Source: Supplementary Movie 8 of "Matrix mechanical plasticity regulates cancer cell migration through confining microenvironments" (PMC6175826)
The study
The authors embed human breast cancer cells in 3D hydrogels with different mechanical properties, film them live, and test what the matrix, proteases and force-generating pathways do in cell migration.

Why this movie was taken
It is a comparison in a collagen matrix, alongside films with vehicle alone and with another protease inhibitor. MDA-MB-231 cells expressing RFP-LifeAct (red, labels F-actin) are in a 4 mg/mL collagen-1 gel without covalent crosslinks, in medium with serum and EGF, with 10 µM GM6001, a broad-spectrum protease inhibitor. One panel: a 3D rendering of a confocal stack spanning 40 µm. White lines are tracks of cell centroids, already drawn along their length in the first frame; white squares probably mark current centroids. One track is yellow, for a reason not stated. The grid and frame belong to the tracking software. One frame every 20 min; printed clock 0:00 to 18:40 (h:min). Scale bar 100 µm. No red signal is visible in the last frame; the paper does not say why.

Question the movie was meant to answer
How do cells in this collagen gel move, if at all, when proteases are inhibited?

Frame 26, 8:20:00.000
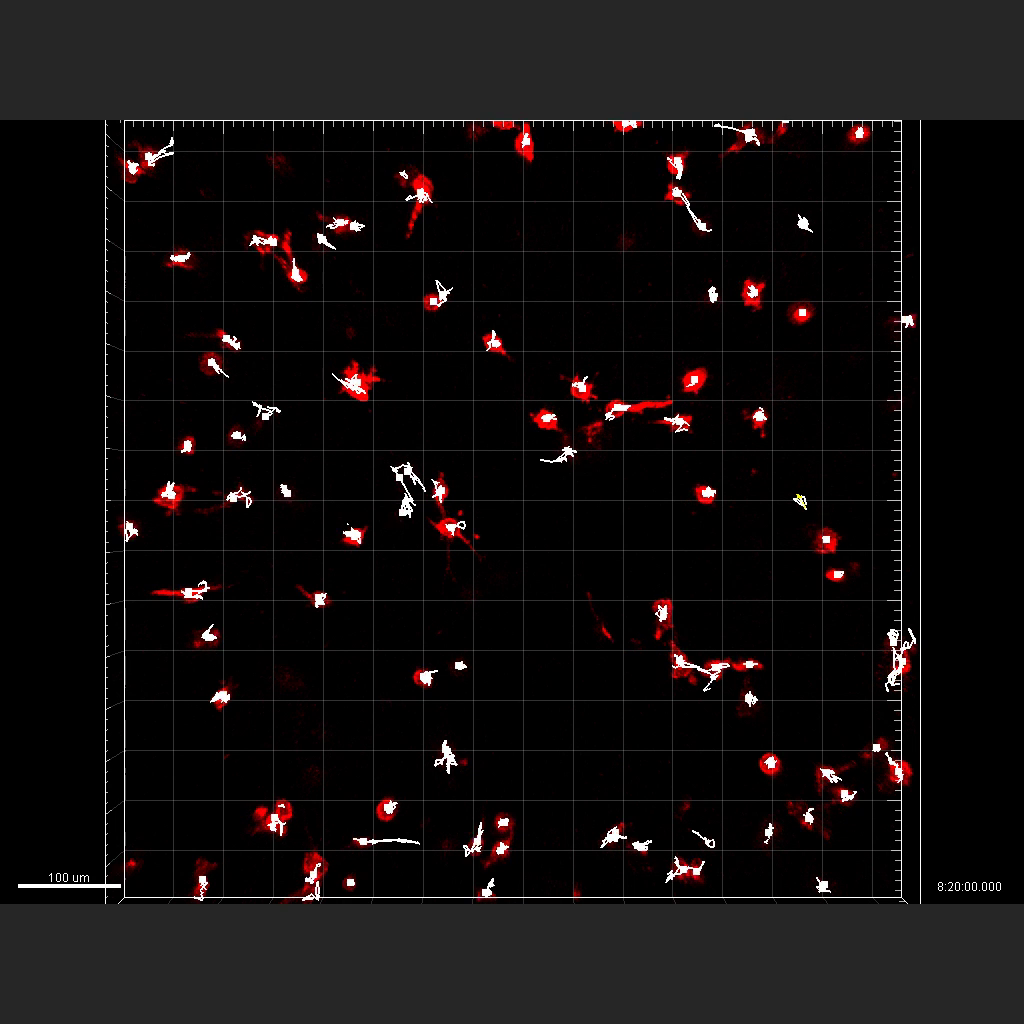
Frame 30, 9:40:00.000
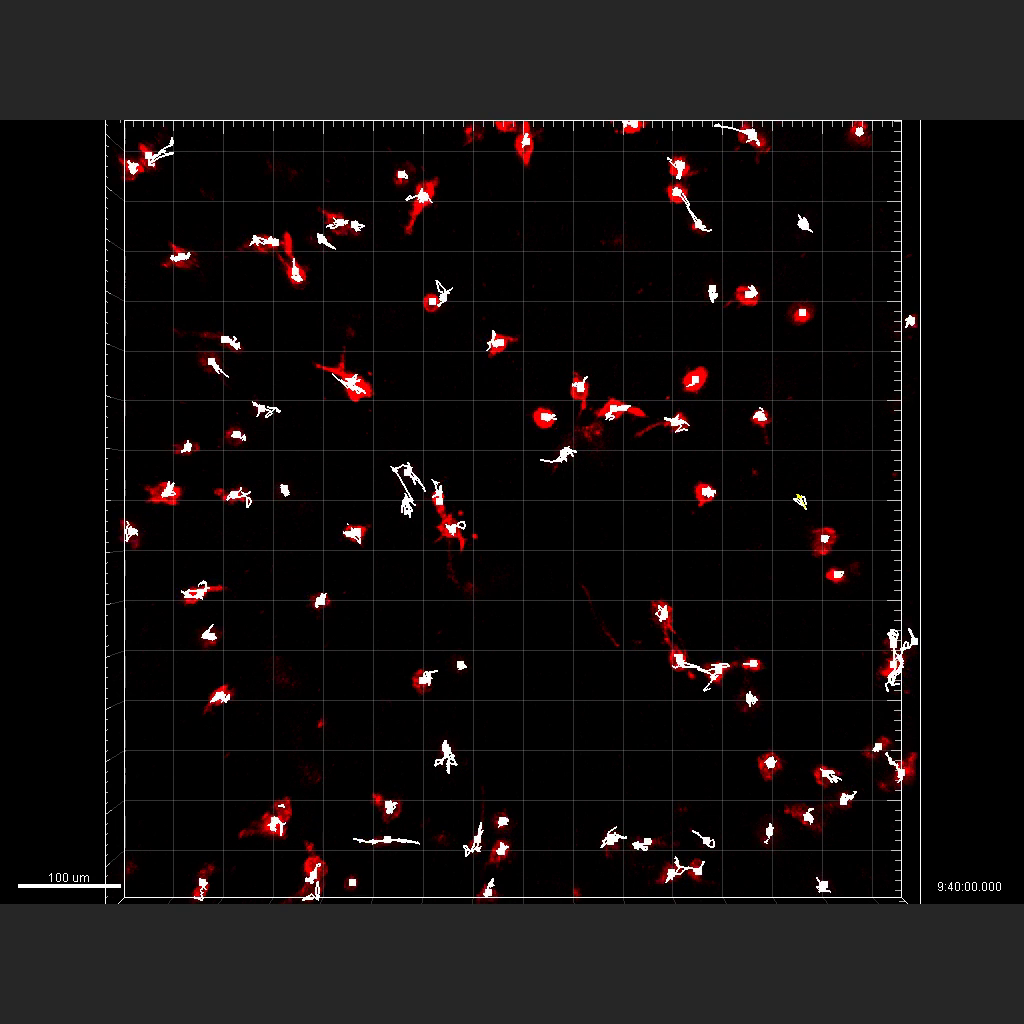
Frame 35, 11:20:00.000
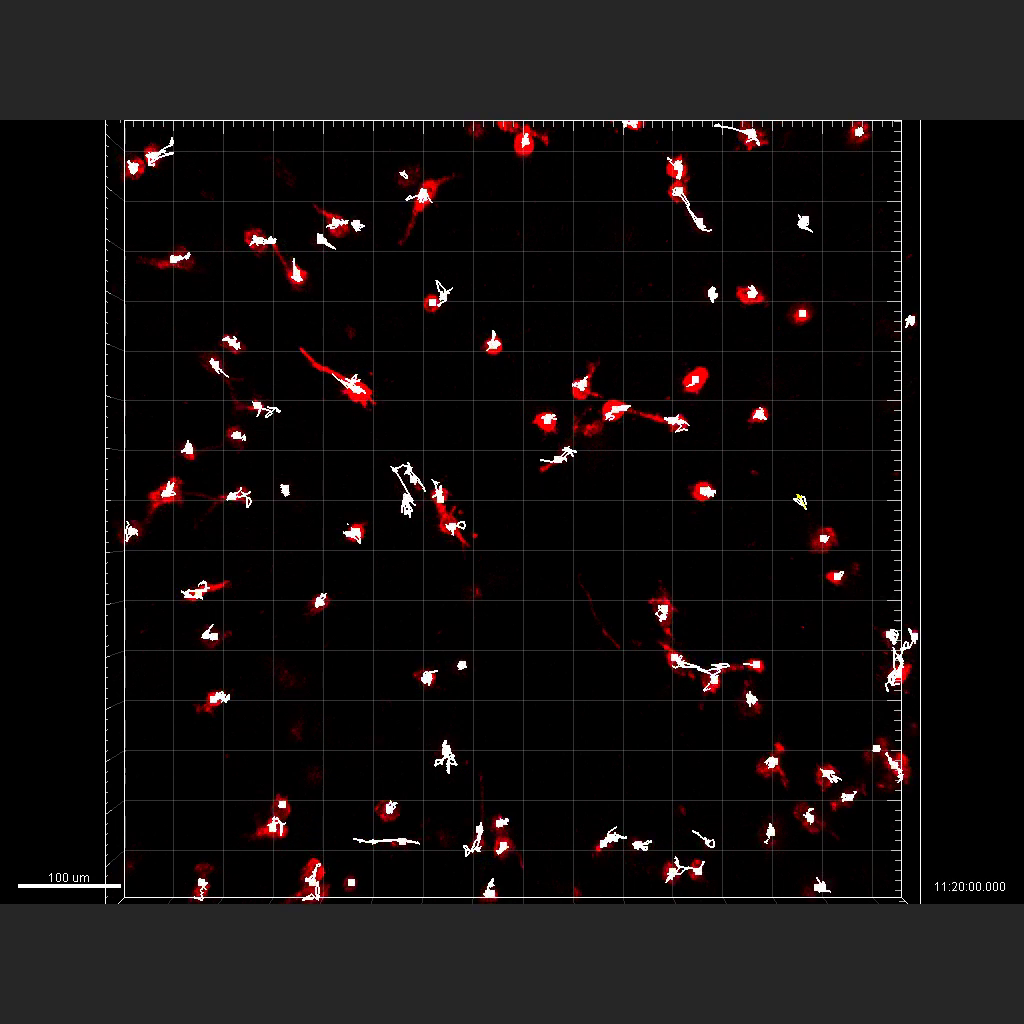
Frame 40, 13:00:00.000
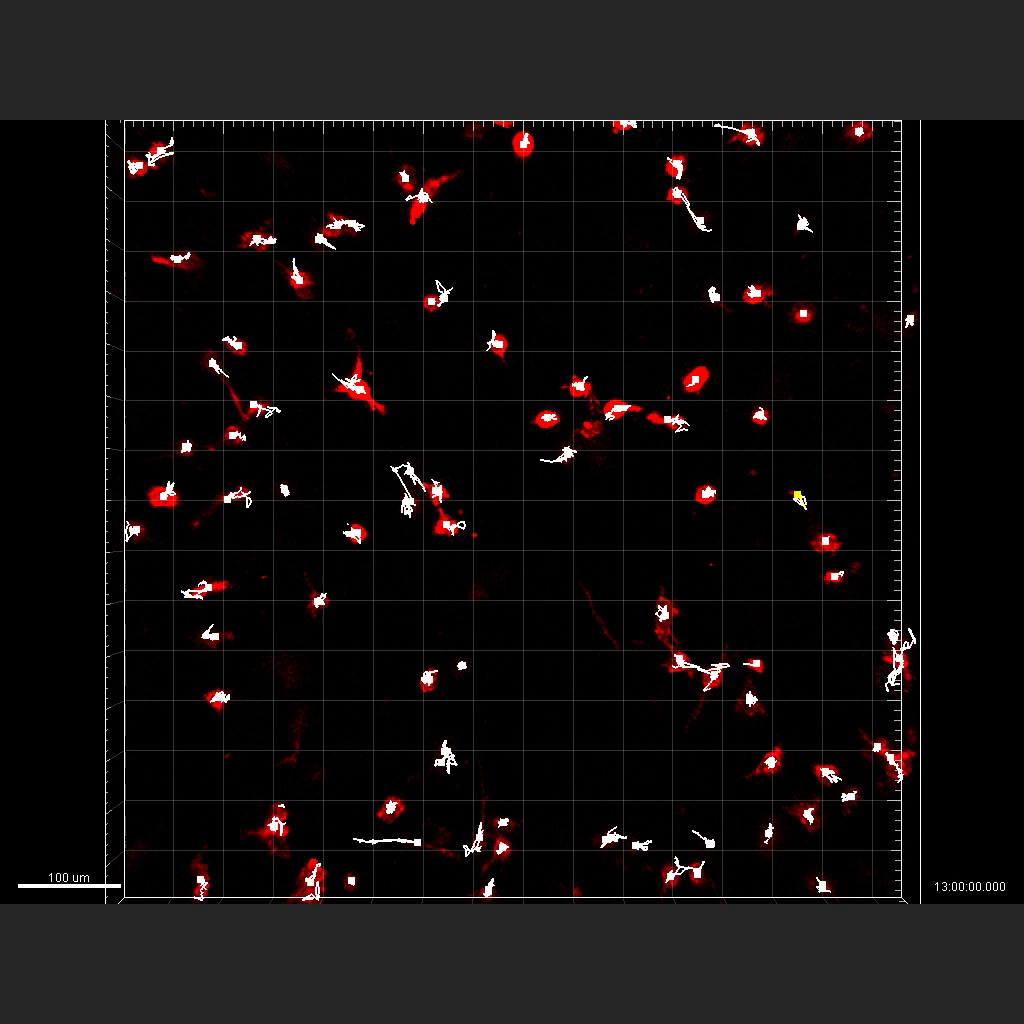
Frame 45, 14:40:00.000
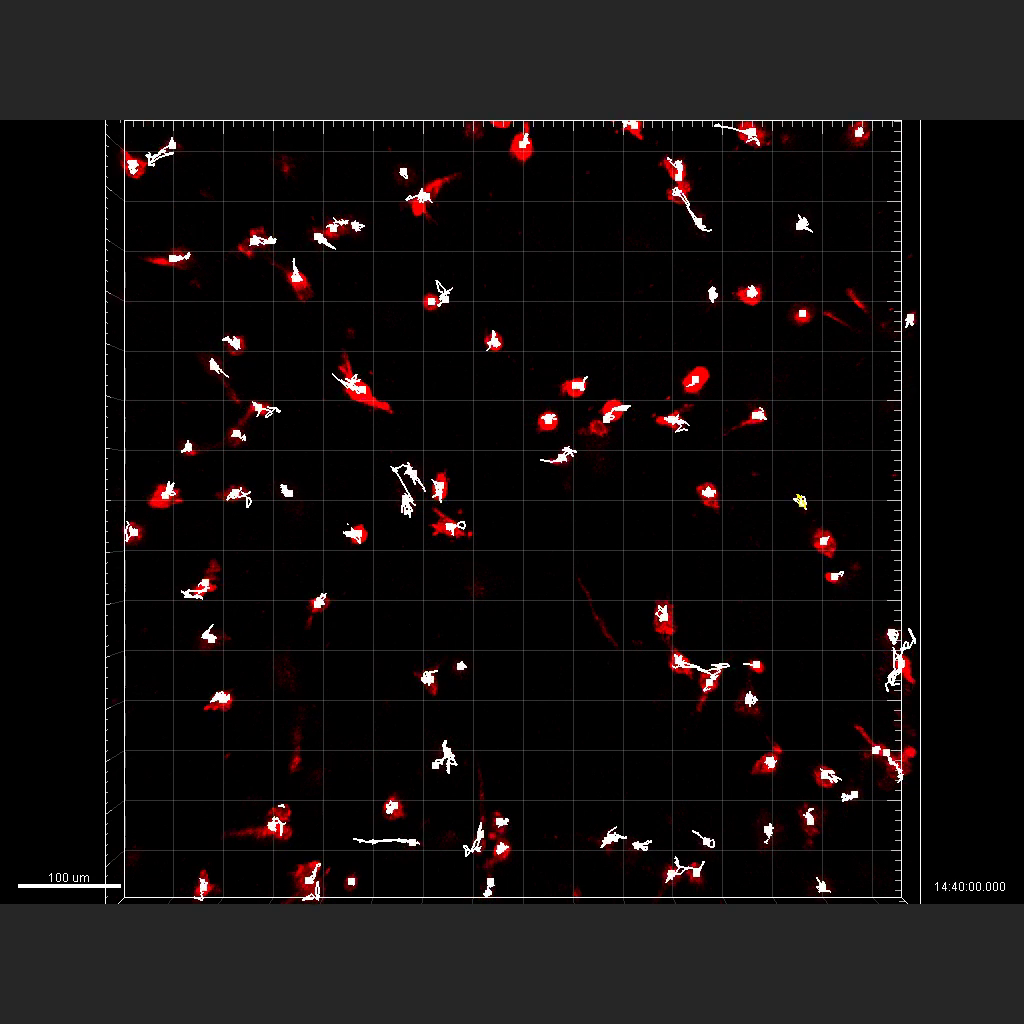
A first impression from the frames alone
A thick arm narrows at its base and its rounded end becomes a separate, long-lived LifeAct-positive body. Seen, from the earlier notes: an arm of about 45 µm thins from about 9:00, its end rounds to about 16 µm across, the link is gone by 12:20, and the separate body persists to 18:20. Inference: either a cell with its nucleus squeezed along the arm, a large cytoplast pinched off because the nucleus could not follow, or a late-resolving daughter cell. A shed cytoplast that keeps F-actin for about 6 h would be unusual and would point to the nucleus as the anchor.

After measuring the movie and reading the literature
A piece separates from a cell pair
In one event in one film, a bright lump moved out along an arm from a pair of cancer cells in collagen, lost its link and sat as a separate rounded body for over six hours; with no nuclear label, it may be a nucleus-free fragment or, more likely, just another small cell leaving the cluster.

The deciding tests, a nuclear label and the original z-stack, are not available, so the identity of this body is untested. What is seen is one event, in one of three collagen movies.

Two touching cells sit right of centre. Until about 4:00 the spot to their right is dark apart from faint haze. At 4:20-5:00 a thin process leaves the right-hand cell and dense material follows it outward, about 20 µm in four hours. The arm reaches about 45 µm. From 9:00 its base thins while its end rounds up. Signal across the neck falls from 227 at 8:20 to 19 at 10:00, rises to 113 at 11:20 as the parent sends out a new thin process, and is at background from 12:00 to 18:20. The body, about 17 x 13 µm, then hardly moves or changes shape (second of 26 compact objects in frame-to-frame overlap). It is somewhat smaller than before separation, and its signal drops by about a sixth around the break, partly because the neck leaves the box, then holds.

A neighbour already lying under the arm is not supported, since the place was dark before. A dim cell below does send a faint streak there, and summed area rises, so a contribution from outside the slab is not excluded.

Two readings remain. A small nucleated cell hidden in the projection, or a sister cell, may have moved out: the distance resembles that of motile cells in this gel, the body falls within the size range of other objects, and in the vehicle movie an object parts, rejoins and parts again. Or the parent shed a cytoplast: only two lobes were visible beforehand, the parent later shows a dark hole like a nucleus, and the body is almost inert. The area budget does not decide. At one threshold the cluster loses area as the body forms, but it regains that area later, the left-hand cell shrinks too, and at a lower threshold there is no clear loss. A tracking marker covers the body's centre. I put a nucleated cell at about 60% and a cytoplast at about 25%.

Movies 7 and 9 gave no clear repeat, with two of four Movie 9 candidates unviewed. Nothing here tests the nucleus as anchor or an effect of the inhibitor.

The paper plots only migration probability, speed and displacement for this gel; its model figure shows the nucleus following the protrusion. The nearest paper opened shows MDA-MB-231 cells leaving small membrane fragments on collagen (PMC7733495). A large, lasting, nucleus-free fragment would be new beside it, but is unproven.

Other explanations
1. Large cytoplast pinched from the parent, about 25%. For: no third cell visible beforehand; body smaller than most; almost immobile; the right-hand cell later shows a dark hole like a nucleus (by eye, frames 46-54); cluster area fell at threshold 100 while the body formed. Against: no nuclear label; the cluster regained its area later with the body still present; the left-hand cell shrank too (383 px at frame 9 to 249 at frame 39), so the right-hand cell's shrinkage (383 to about 255) is not specific; threshold 60 gives no clear loss. Steady LifeAct for 6 h is compatible with both readings.
2. Pre-existing neighbour at another depth or entering the slab, about 10%. Against: site dark until the arm arrives, and material travels continuously along it. For: summed area rises at both thresholds, and a dim cell below sends a faint streak to this spot from about frames 11-19 onwards, though it is much dimmer than the body.
3. Late-resolving daughter or splitting of a binucleate cell: included in the best explanation; no rounding or cleavage is seen in frames 1-27.
4. Rendering, compression or overlay artefact, under 5%. All adjacent frames differ (mean difference at least 1.29) and the body persists for 20 frames. Against: body measurements are identical in frames 47 and 48, so compression may copy local blocks; larger frame differences recur about every 12 frames.

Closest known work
Nearest opened: PMC7733495 (passages). MDA-MB-231 cells on collagen I fibrils release membrane-bound vesicular fragments in their wake. Same cell line and ligand. Differs: coated glass rather than a 3D gel; vesicular structures left behind rather than a 17 µm F-actin-rich body at an arm's end. What would be left as new is only the size, place and persistence of the body, and only if it lacks a nucleus, which is untested.
PMC13314484 (opened, passages): review describing cytothripsis, the death of DOCK8-deficient lymphocytes during migration. Differs in cell type, genotype and outcome.
PMC13419584 (abstract in search only): neutrophil cytoplasts without nuclear signal in lung capillaries. Different cell and setting.
PMC6627020 (abstract in search only): the nucleus as obstacle in confined HT1080 migration.

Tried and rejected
- First crops were off target or too low; corrected in checks.
- Area conservation as proof of a split: rejected, because it changes with threshold and the cluster later regains area.
- Automated search for other separations: found the target, otherwise overlaps, lobes, protrusions or dim cells where viewed; unverified in IPN movies.
- A dark nuclear hole in the body: not testable under the marker.
- Neighbour lying under the arm beforehand: not supported, site dark until the arm arrives.
- Abstract searches on fragmentation, CLASP, cytofission and cytoplasts gave no match in this system; they cannot rule one out.

